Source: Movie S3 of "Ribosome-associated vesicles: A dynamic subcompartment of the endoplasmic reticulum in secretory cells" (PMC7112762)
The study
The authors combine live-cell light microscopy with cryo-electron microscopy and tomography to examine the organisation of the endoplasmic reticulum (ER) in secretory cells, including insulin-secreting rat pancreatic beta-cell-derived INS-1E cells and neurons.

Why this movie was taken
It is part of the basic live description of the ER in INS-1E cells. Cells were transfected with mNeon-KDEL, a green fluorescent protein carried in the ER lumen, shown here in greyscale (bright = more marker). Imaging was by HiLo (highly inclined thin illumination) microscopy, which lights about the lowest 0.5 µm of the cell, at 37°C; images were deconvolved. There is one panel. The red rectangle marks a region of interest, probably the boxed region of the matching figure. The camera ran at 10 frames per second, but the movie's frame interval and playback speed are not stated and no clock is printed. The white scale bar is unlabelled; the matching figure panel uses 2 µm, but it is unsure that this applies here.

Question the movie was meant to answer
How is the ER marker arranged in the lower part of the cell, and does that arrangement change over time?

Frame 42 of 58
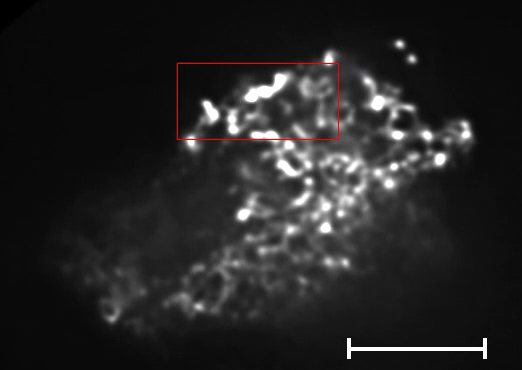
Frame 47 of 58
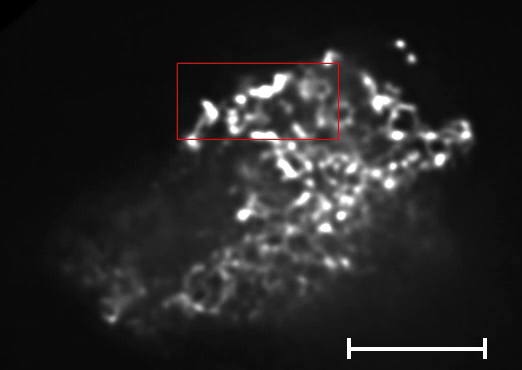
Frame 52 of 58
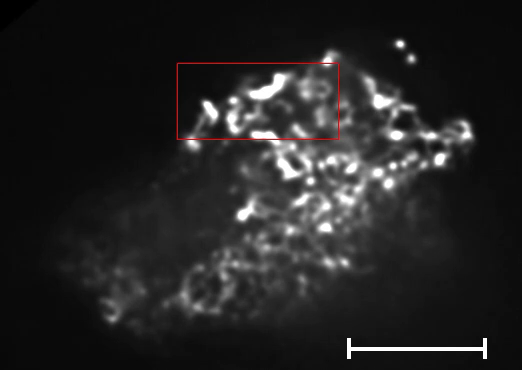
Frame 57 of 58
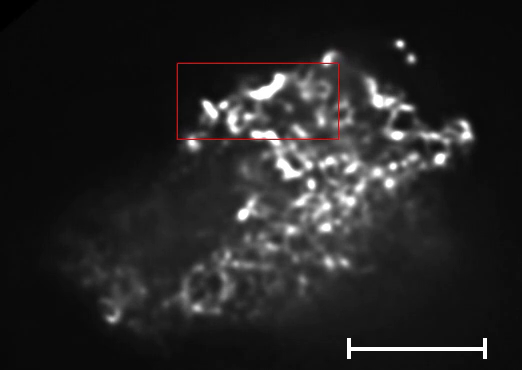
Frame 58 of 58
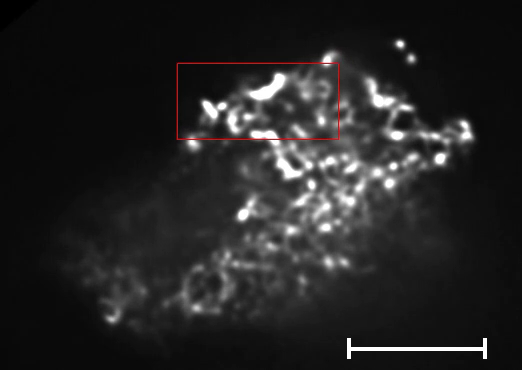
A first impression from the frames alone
A round marker-filled bead separates from a large ER domain and travels directionally to another domain. The frames show the chain's end thinning (41-44), a round bead standing apart by frame 46, and stepwise outward travel past the upright body until it touches the outermost rod at frame 58. The parent body stays in place and re-smooths. KDEL-tagged lumen is classically expected in one continuous network, so a discrete, mobile packet is a candidate for a separate ER-derived carrier that moves between ER domains. A swelling sliding on a sub-resolution tubule is the main alternative.

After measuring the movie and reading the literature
ER-filled bead slides between bright ER domains
In one event in one cell, a bright blob of ER marker leaves a large ER patch and glides to another; the authors already traced this same spot in their Figure 1, it had reached the patch from the other side, and a faint line of marker lies behind it, so the movie does not show a free vesicle budding off.

Tests that could settle the nature of this bead, bleaching it in transit or imaging its membrane, cannot be run here. What follows rests on one event in one cell.

The observation holds. At the outer end of a large bright ER domain a knob thins, stands apart by frames 45-46, and travels past the upright ER element to touch the outermost rod at frame 58. The path is nearly straight, 23.6 pixels, with a slow-down at frames 50-52. Drift, bleaching and splicing do not explain it.

The interpretation needs correcting. The bead is probably not born from the dumbbell: a dimmer, tailed punctum approaches from the right at frames 21-31, merges, and a bulge slides along the domain's underside before the bead emerges. That the two are one object is likely, not proven; the outgoing bead is brighter.

Nor is the space behind it empty. At 4 of 5 mid-route sites the signal at frame 58 exceeds everything seen there in frames 1-38, and an isolated dot shows that the bead's halo is too narrow to explain this. This suggests a thin ER strand. But the upright element grows towards the path at the same time, only a shallow dip separates them, and the sites nearest the parent became dimmer.

The trail does not generalise. On the bead's own approach 4 of 6 sites brightened and 2 did not. In S2, apparently the same cell, one bead ran along a strand that was already there. In neurons (S5), a punctum passes or dwells at three stationary puncta and leaves dark gaps essentially unchanged. I therefore favour a swelling on a thin tubule only slightly over a closed vesicle, about 50% to 38%.

The source paper already shows this event. Fig. 1C draws the path, 1D is its kymograph, and 1E follows the punctum from approach to contact. Fig. S2 shows the neuronal equivalent. The text calls such puncta 'appearing untethered', yet concedes that light microscopy cannot definitively separate them from tubules, and Fig. 2 shows RAV-like structures on thin tubules in fibroblasts. ER fragmentation into puncta is known from reticulon overexpression and NMDA stimulation.

So the finding is real and already plotted. What remains is a caution: in this one example the punctum passes along a large ER domain and leaves signal on its route, so by itself it is weak evidence for a free vesicle.

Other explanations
(1) Closed ER-derived vesicle (RAV), the paper's reading: about 38%. For: round, dark space ahead, directed motion, no trail in the neuron gaps (S5), and closed ribosome-bound vesicles by cryo-ET. Against: wake signal at 4 of 5 sites here; no tomogram, bleach or membrane marker of this bead. A vesicle plus a separately growing ER branch fits too.
(2) De novo budding from the dumbbell as the whole story: about 8%. For: outgoing bead is brighter than incoming (15-19k against 8-13k, clipped). Against: a punctum enters 12-13 frames earlier and a bulge crosses without a break. Identity of incoming and outgoing bead is not proven.
(3) Out-of-plane ER entering the thin lit layer: about 3%; smooth sideways travel at similar brightness speaks against it.
(4) Drift, bleaching, splicing or compression: <1%.

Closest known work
PMC7112762 (source, opened): same bead, same path, plotted; read there as a mobile vesicle. Left as new: only the wake measurement in this one event. PMC6876568 (passages opened): reticulon-driven ER tubule constriction and fission with disconnected KDEL puncta; differs in overexpression and in tubules snapping rather than a bead travelling. PMC2668765 (passages opened): reversible ER fission after NMDA receptor stimulation in neurons, ER continuous at rest; differs in trigger, and its authors also caution that isolation was rarely complete by FRAP. PMC6742417, PMC6314542, PMC11643642: abstracts in search only, not opened; leads for luminal nanodomains and tubule contraction.

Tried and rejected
Strict bead detector missed the known S3 bead, so its empty S2 result was discarded. A looser tracker found the S3 event (frames 25-49, 49 px, linking across the domain) and 18 directed S2 tracks, but its longest S2 hit is a false link between stationary blobs, so no rate is claimed. First halo control was mis-centred and was redone. General claim that beads lay trails: rejected. S2 numbers refer to kept frames (every second file frame).

